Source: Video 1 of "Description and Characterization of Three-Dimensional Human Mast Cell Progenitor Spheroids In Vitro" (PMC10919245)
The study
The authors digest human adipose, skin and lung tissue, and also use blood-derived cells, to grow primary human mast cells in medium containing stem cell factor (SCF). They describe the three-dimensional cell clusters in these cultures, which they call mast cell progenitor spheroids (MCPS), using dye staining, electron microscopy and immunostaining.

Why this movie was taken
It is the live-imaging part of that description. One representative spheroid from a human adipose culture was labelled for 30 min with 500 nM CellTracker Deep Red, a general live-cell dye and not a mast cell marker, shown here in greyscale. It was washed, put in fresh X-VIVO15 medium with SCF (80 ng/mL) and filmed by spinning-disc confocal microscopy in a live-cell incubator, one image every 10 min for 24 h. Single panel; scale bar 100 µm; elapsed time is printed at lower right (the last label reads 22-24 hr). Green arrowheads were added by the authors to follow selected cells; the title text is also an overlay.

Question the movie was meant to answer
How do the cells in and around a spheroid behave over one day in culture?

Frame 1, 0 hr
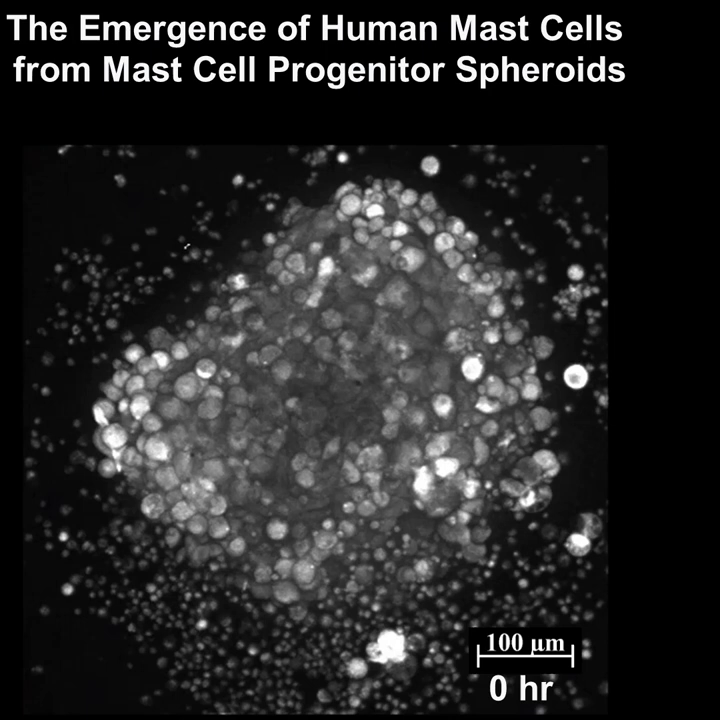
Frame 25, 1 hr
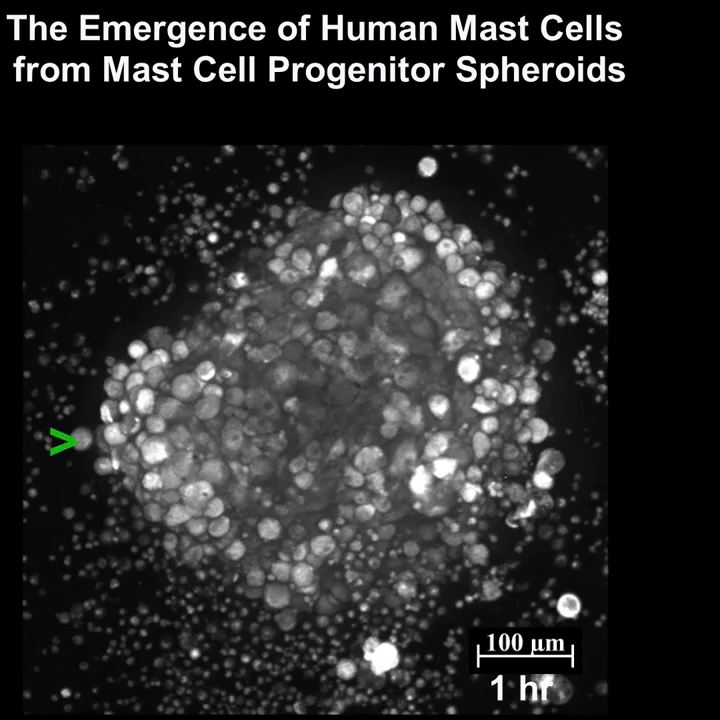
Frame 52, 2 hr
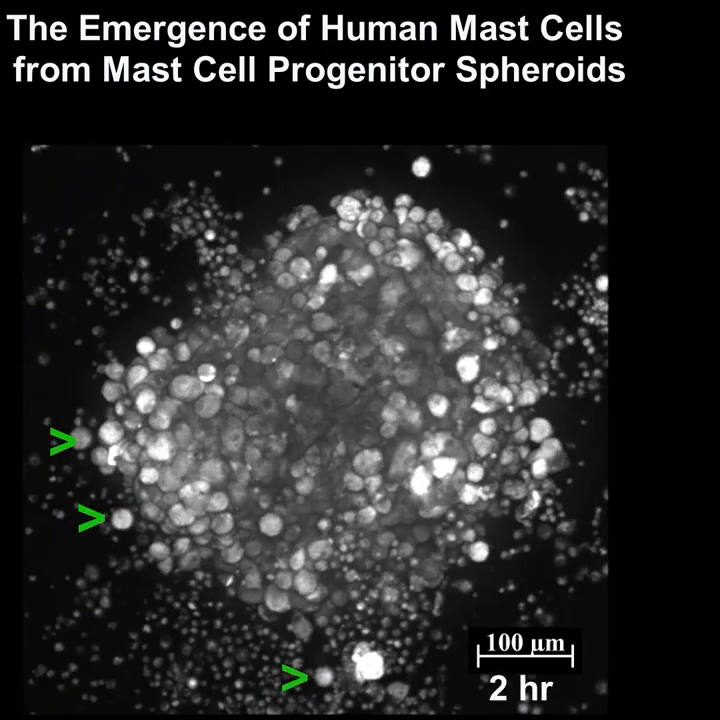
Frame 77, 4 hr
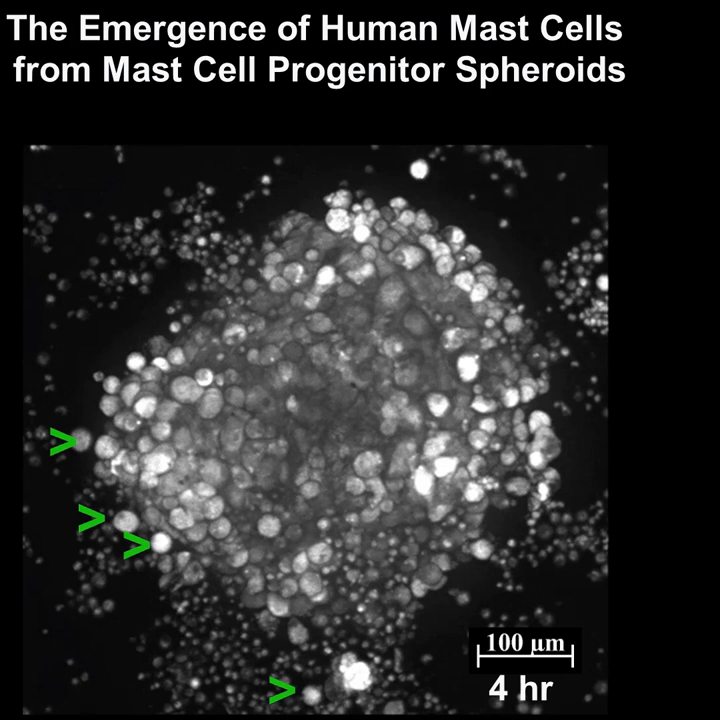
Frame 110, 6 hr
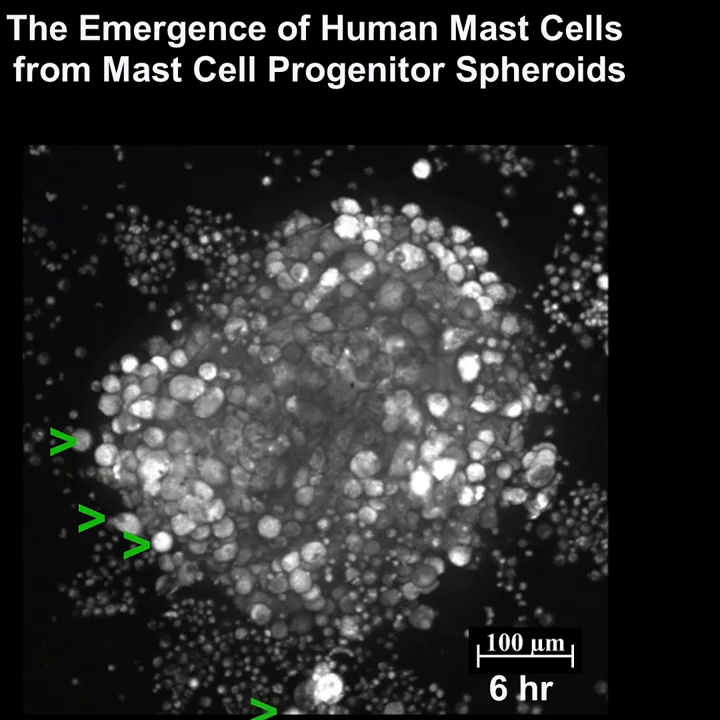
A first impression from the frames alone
The large dim body with bright cells around it may be a crown-like structure on an adipocyte remnant. Seen: a dim rounded body, much larger than its neighbours, holds its place all day with strongly labelled cells pressed on part of its edge, while rim cells around it exchange positions. Known: this is an adipose culture; a lipid droplet would exclude a protein-reactive dye; in adipose tissue, macrophages gather round dying adipocytes as crown-like structures. Inference: the spheroid may contain a residual adipocyte or ghost that anchors scavenging cells, so it would be a mixed tissue micro-niche rather than a pure progenitor cluster. The notes recorded the arrangement but not this identity.

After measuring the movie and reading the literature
Large dim body is probably not an adipocyte
In one mast cell spheroid, one large round object flanked by two to three very bright cells stays put for most of a day, but most of it carries as much dye as the rest of the spheroid, so it looks more like one big cell or overlapping cells than the remains of a fat cell ringed by scavengers.

The decisive tests, a lipid stain, a nuclear stain and a z-stack, cannot be run on this movie. What follows concerns one body in one spheroid.

The first reader saw a large dim round body with bright cells on its edge and proposed a dead fat cell ringed by scavengers. The object exists. It lies in the right flank, about 36-40 µm across by eye, roughly twice a typical cell, with two saturated cells on its upper and left sides and a third on its right. About half its perimeter faces bright cells until about f327, more than at at least 96% of other dim positions, though not uniquely.

Two parts of the description fail. First, "dim" is relative: its mean grey level is mid-range for the spheroid, about ten times empty background; 43-58% of 996 same-size areas are dimmer. It looks dark beside saturated neighbours. One measurement goes the other way: its right-lower part is only as bright as the gaps between cells, so partial dye exclusion, blurred by haze, remains possible. An internal spot and a lower crescent keep their spacing to 1.3 px, as only 35 of 549 control pairs do, but the spot is equally steady relative to the top bright cell, so a tight group of cells fits as well as one cell. Texture is ordinary. Second, it is not unchanged all day: the body-only match falls from 0.82 at f327 to 0.59 at f400, when small cells overlie it. Other interior sites are as still, so nothing shows that it anchors its neighbours.

The two brightest cells draw together and join, but saturation rises three-fold, so neither fusion nor engulfment can be claimed.

The preparation also argues against the idea. The oily layer was removed and spheroids appear about a week later, from blood too. The paper's SEM shows large bodies in lung and CD34+ spheroids, and the paper never mentions adipocyte remnants or stains lipid or macrophages. Published crowns share size and persistence: remnants above 25 µm are ringed and do not shrink for over 100 h, and mast cells can join macrophages around mouse adipocytes. This makes the idea possible, not likely.

My reading is a large labelled cell or overlapping cells, about 75%; an adipocyte remnant with a partial crown about 6-8%. The proposed crown-like structure is not shown, and the score is low.

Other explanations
1. Crown-like structure on an adipocyte remnant (about 8%). For: adipose origin; 36-40 µm exceeds the 25 µm limit for uptake by one macrophage in PMC8179930; about half the edge is held by bright cells; part of the body is as dim as gaps, so partial dye exclusion is possible. Against: the rest is labelled; only half surrounded; lipid layer aspirated in isolation, spheroids appear about a week later and also form from blood; large bodies in non-adipose spheroids.
2. Multinucleated giant cell or large macrophage (about 10%, included within the 75%). For: size, coherence. Against: no nuclei resolved.
3. Dying or swollen cell with engulfing neighbours (about 10%). For: bright cells draw together and the body becomes hazier late. Against: rising saturation and overlying small cells give the same look; no fragmentation seen.
4. Dim area is mainly an intercellular gap or haze made to look like a body by saturated neighbours (about 7%). For: right-lower part equals gap level. Against: steady internal spot and crescent.

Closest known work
Nearest: PMC8179930 (passages opened): live imaging of mouse adipose explants with lipid dye and labelled macrophages; remnants above 25 µm are ringed, crowns take about 24-48 h, no shrinkage over >100 h. Same: size range, persistence. Differs: lipid and macrophages identified there, neither here. Left as new: only the possible setting (a human mast cell spheroid), which is unproven.
PMC4878183 (passages opened): in-vitro crown model, macrophages digesting dead adipocytes extracellularly. Differs: known cells, deliberate mixing.
PMC3229589 (passages opened): in obese mouse fat, macrophages and mast cells accumulate and often envelop adipocytes. Differs: in vivo.
PMC12848297, PMC5108340: search openings only.
No search returned a crown-like structure in a human mast cell spheroid; searches cover titles and abstracts of open papers only.

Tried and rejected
Dye exclusion of the whole body: rejected; of its right-lower part: not excluded. Special texture: rejected, ordinary variation. Coherence as proof of one cell: rejected, because spot to the top bright cell is equally steady, although such steadiness is rare among control pairs (35 of 549). Unique stability: rejected. Unique half-ring: weak. Fusion of the two bright cells: inseparable from saturation. Void control near (463, 413): small dark spot at 0.64-0.70 of its ring, but the search may have found a gap between cells; the body/ring ratio in that call was miscomputed and discarded. A check returned nothing and was rerun smaller as a check. Scale-bar reads in checks started inside the bar; corrected in a check.

